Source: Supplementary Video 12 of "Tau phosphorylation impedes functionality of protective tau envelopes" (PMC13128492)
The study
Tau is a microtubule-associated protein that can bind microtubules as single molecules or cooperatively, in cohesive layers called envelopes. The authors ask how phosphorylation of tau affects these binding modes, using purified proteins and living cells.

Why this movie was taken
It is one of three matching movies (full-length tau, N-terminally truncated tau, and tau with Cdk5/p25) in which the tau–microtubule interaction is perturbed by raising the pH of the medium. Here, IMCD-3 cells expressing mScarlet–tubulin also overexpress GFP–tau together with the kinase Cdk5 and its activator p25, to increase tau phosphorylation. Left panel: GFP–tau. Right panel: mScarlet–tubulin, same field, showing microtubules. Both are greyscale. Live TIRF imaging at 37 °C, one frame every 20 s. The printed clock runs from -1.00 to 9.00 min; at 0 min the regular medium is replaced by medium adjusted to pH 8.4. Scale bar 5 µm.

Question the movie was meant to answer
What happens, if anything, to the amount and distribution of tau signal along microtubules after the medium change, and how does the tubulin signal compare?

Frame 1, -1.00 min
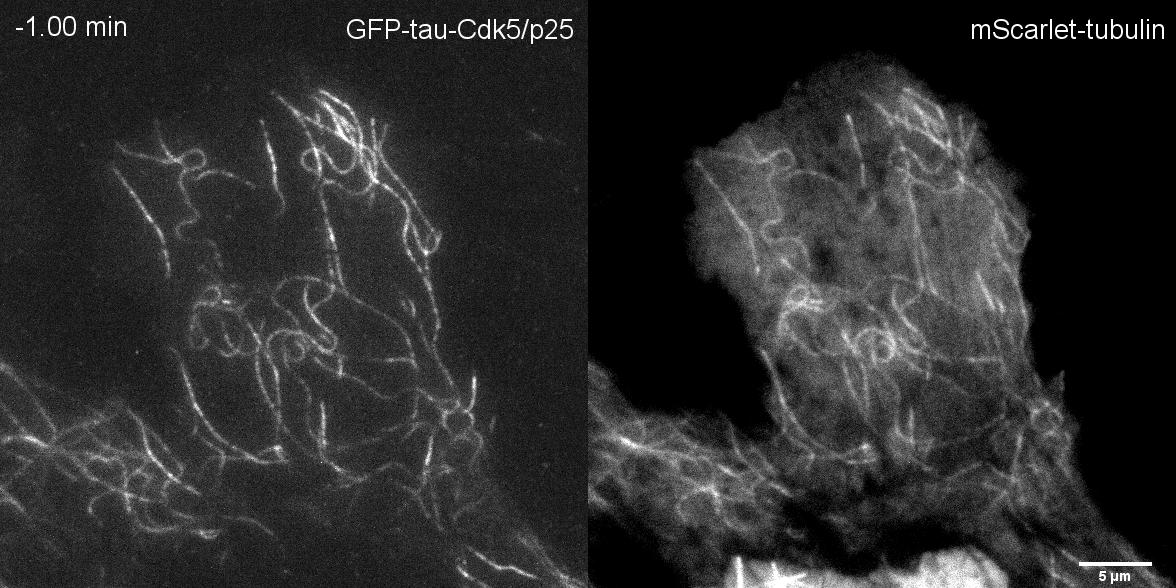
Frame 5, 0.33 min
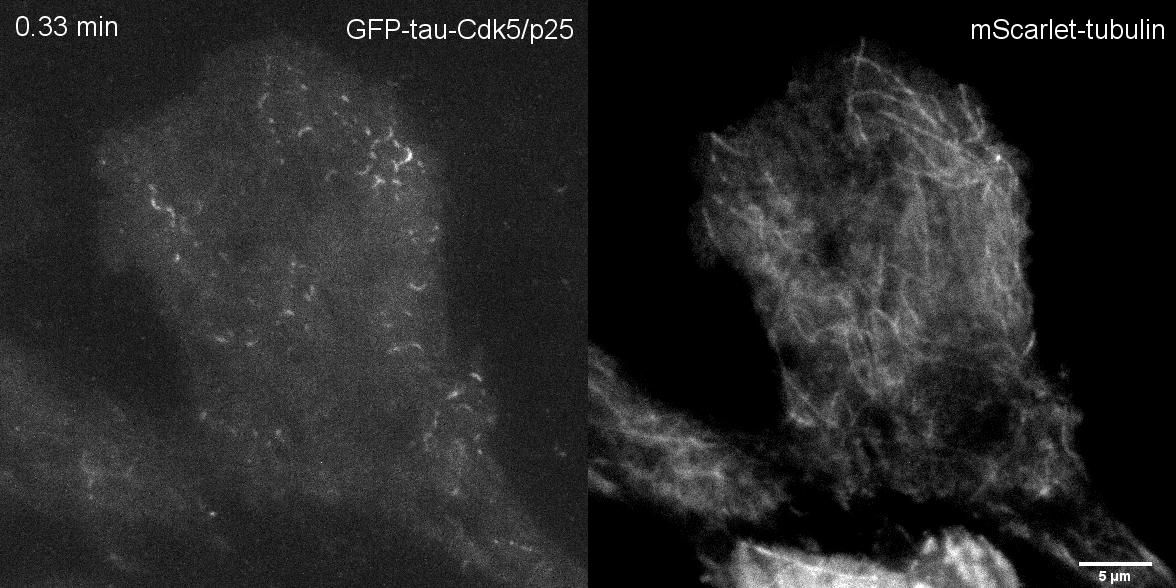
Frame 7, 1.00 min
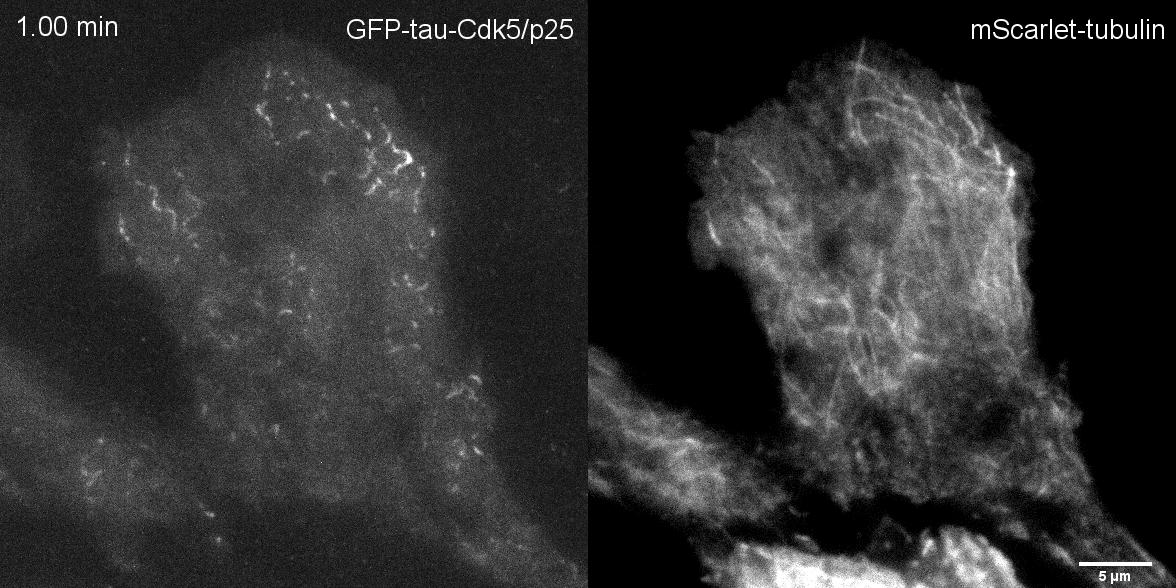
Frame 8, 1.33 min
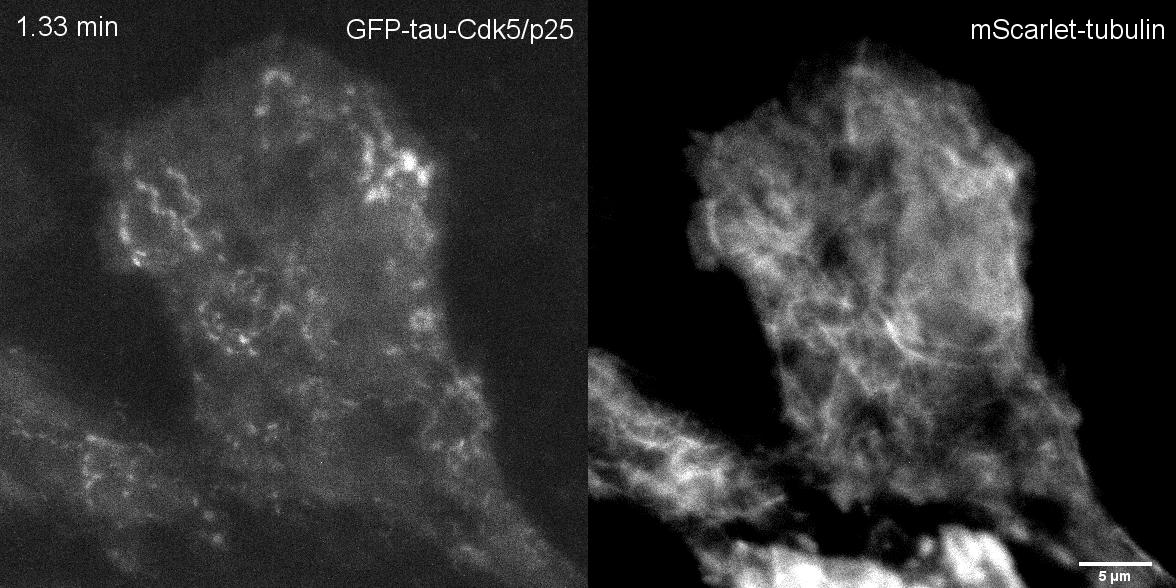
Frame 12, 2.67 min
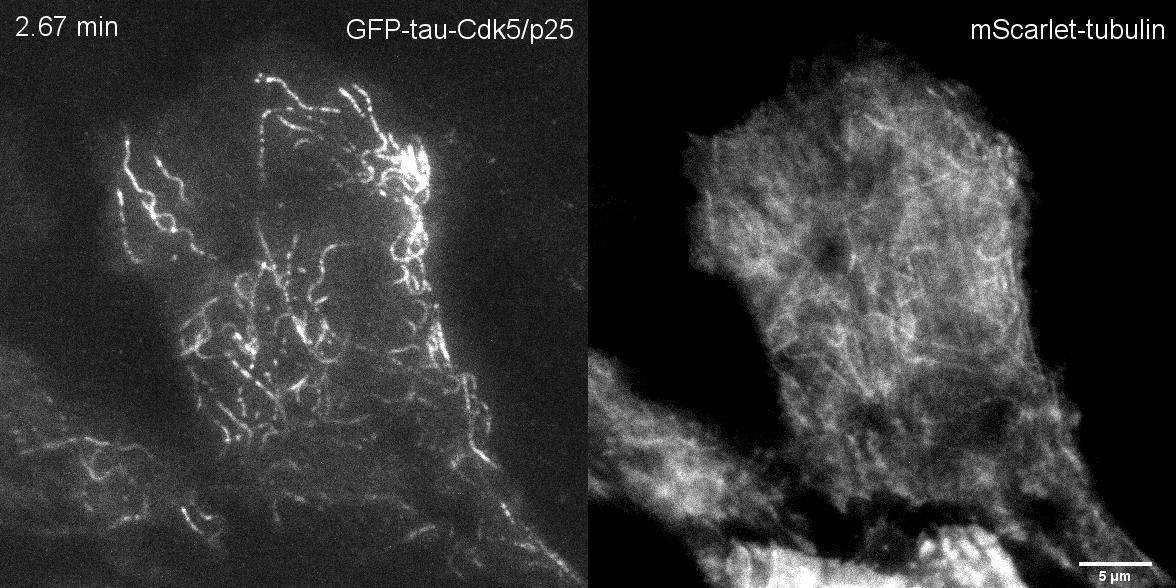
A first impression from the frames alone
Microtubule movement seems to pause after tau release and resume minutes later. Seen: before the exchange tau-coated filaments change shape markedly every 20 s. Retained arcs keep nearly the same shape and place at 0.33-1.00 min, and the left wavy strands and upper strands barely move from 1.67 to 2.33 min. From about 3.67 min, and strongly at 5.0-6.0 min, loops open and strands shift. Established: tau can obstruct kinesin-1. Inference: losing tau might be expected to free motors and increase movement, so a pause points to direct pH effects on motors, ATP or cortex, or to selective retention on anchored microtubules.

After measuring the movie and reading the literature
Apparent microtubule pause likely reflects uneven frame timing
Microtubules seemed to freeze after the high-pH medium and move again minutes later, but the stillest frame pairs occur simultaneously in every measured cell of the same field and recur in all three matched movies, so they most likely reflect late frames rather than a cellular pause; a small slowing in one cell cannot be excluded.

Do microtubules stop when alkaline medium releases tau, and start again minutes later? First, what cannot be tested: there are no acquisition timestamps, no tau-free cell line and no pH 7.4 swap among the movies, and only one Cdk5/p25 movie.

The still frame pairs are real. Overlays show almost no movement at 0.33-0.67 and 1.67-2.00 min in tau and tubulin. But such pairs, each just after an unusually large jump, occur 11 times across 3 of 3 pH movies. At these frames every cell in the field behaves alike: in 6 of 6 neighbouring regions the same frames rank highest, with rises correlated 0.79-0.96 with the main cell. Some individual neighbour events are weak. Synchrony across separate cells, on a different irregular schedule in each movie, points to acquisition. Correlation over the two intervals together is near normal in most events, as expected if one frame is late and the next on schedule. Refocusing may add to the jumps but does not explain the similar pair. The Methods say only 'every 20 s', so the cause of the lateness is inferred. Two more still pairs, at frames 15-16 and 23-24, fall inside the supposed resumption.

Focus adds to the impression. Tubulin in the Cdk5 cell is defocused at 1.33 min and hazy until about 3.5 min; adding haze to good frames lowered the same measure.

Away from these pairs, tau-marked pieces in the Cdk5 cell moved as much at 0.67-1.0 min as before (0.51 vs 0.44). They were modestly slower at 2.0-3.33 min (0.34) and stayed so at 4.0-5.67 (0.36) and 7-9 min (0.37): no resumption. The left strands are as stable at 3.67-5.33 min as during the claimed pause. In the two control cells tubulin moved slightly more during tau loss: tau-deltaN 0.33 vs 0.27, full-length tau 0.31 vs 0.26. The tau-deltaN filaments carry no visible tau then, so this meets the reader's refuting condition, though in another cell.

Against this reading: tubulin in the Cdk5 cell stays low outside the events (0.05-0.06 vs 0.18), more than haze predicts, and partly recovers (0.13); the full-length cell dips at 1.7-3 min (0.14 vs 0.26); the upper neighbour in the tau-deltaN movie does not speed up. A modest slowing in one cell remains possible.

The paper notes dynamic microtubules but does not analyse movement. Stationary segments beside moving ones are known in epithelial cells, and tau inhibits some kinesins but not dynein, so losing tau need not speed microtubules. What is new is only a caution: do not read speeds from these movies' printed clock.

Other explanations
1. A real modest slowing in the Cdk5/p25 cell (about 15%). For: V12 tubulin 0.06 vs 0.18 and tau 0.34 vs 0.44 away from the events; V10 tubulin dips at 1.7-3 min. Against: tau motion stays at 0.36-0.37 to the end, so nothing resumes; V11 0.24 vs 0.27; focus changes; one Cdk5 cell.
2. Direct pH arrest of motors, ATP supply or cortex (about 3%). Against: same medium, no arrest in 2 of 2 other cells at 0.67-1.67 min. Mechanism untested.
3. Tau kept on anchored microtubules, as a contributor (about 10%). For: left strands stay put at 1.67-3 min in both channels. Against: they are as stable at 3.67-5.33 min and other tau-marked pieces move at 0.67-1.0 min. No anchoring marker.
4. Refocusing alone, without uneven timing. For: focus and brightness change at some V12 events. Against: it explains a drop but not the unusually similar next pair; two-frame correlation is near normal at most events; V10 sharpness barely changes at frames 12 and 18.
5. Duplicate frames: rejected, background noise differs in every pair.

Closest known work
PMC4790857 (opened), nearest for the motion: in LLC-PK1 cells bends form by motor-driven transport of microtubule segments against transient pinning points, less with dynein inhibited. Same: stationary segments beside moving ones in epithelial cells. Differs: no tau, no pH change.
PMC5902456 (opened): tau inhibits kinesin-1 and kinesin-3 but not dynein. It supports the reader's premise only for kinesins. Differs: no pH step, no filament arrest in the passages read.
PMC13128492 (opened): same movies; tau loss and return, not movement.
PMC13619133 (opened by keyword, only header and abstract returned): hyperphosphorylated tau and organelle trafficking; no pH-driven arrest seen there.
No paper on microtubule arrest after alkalinisation appeared in checks. What is left as new is only a caution on these movies' timing, not biology.

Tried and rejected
Raw frame differences: noise-dominated. First block matching failed on a file name. Whole-cell block matching: pinned by static haze in tubulin; replaced by ridge-centred patches. Tau-high vs tau-low tubulin ridges: too noisy to separate. Conversion of correlation to elapsed time is approximate, gives a weak result at V11 frames 16-17, and fails at the exchange step. V10 tubulin frame 27 jumps about 92 px in tubulin only and was excluded. Still-frame check of V11 at frames 8-17: frames 10-11 and 16-17 look alike in all three cells.

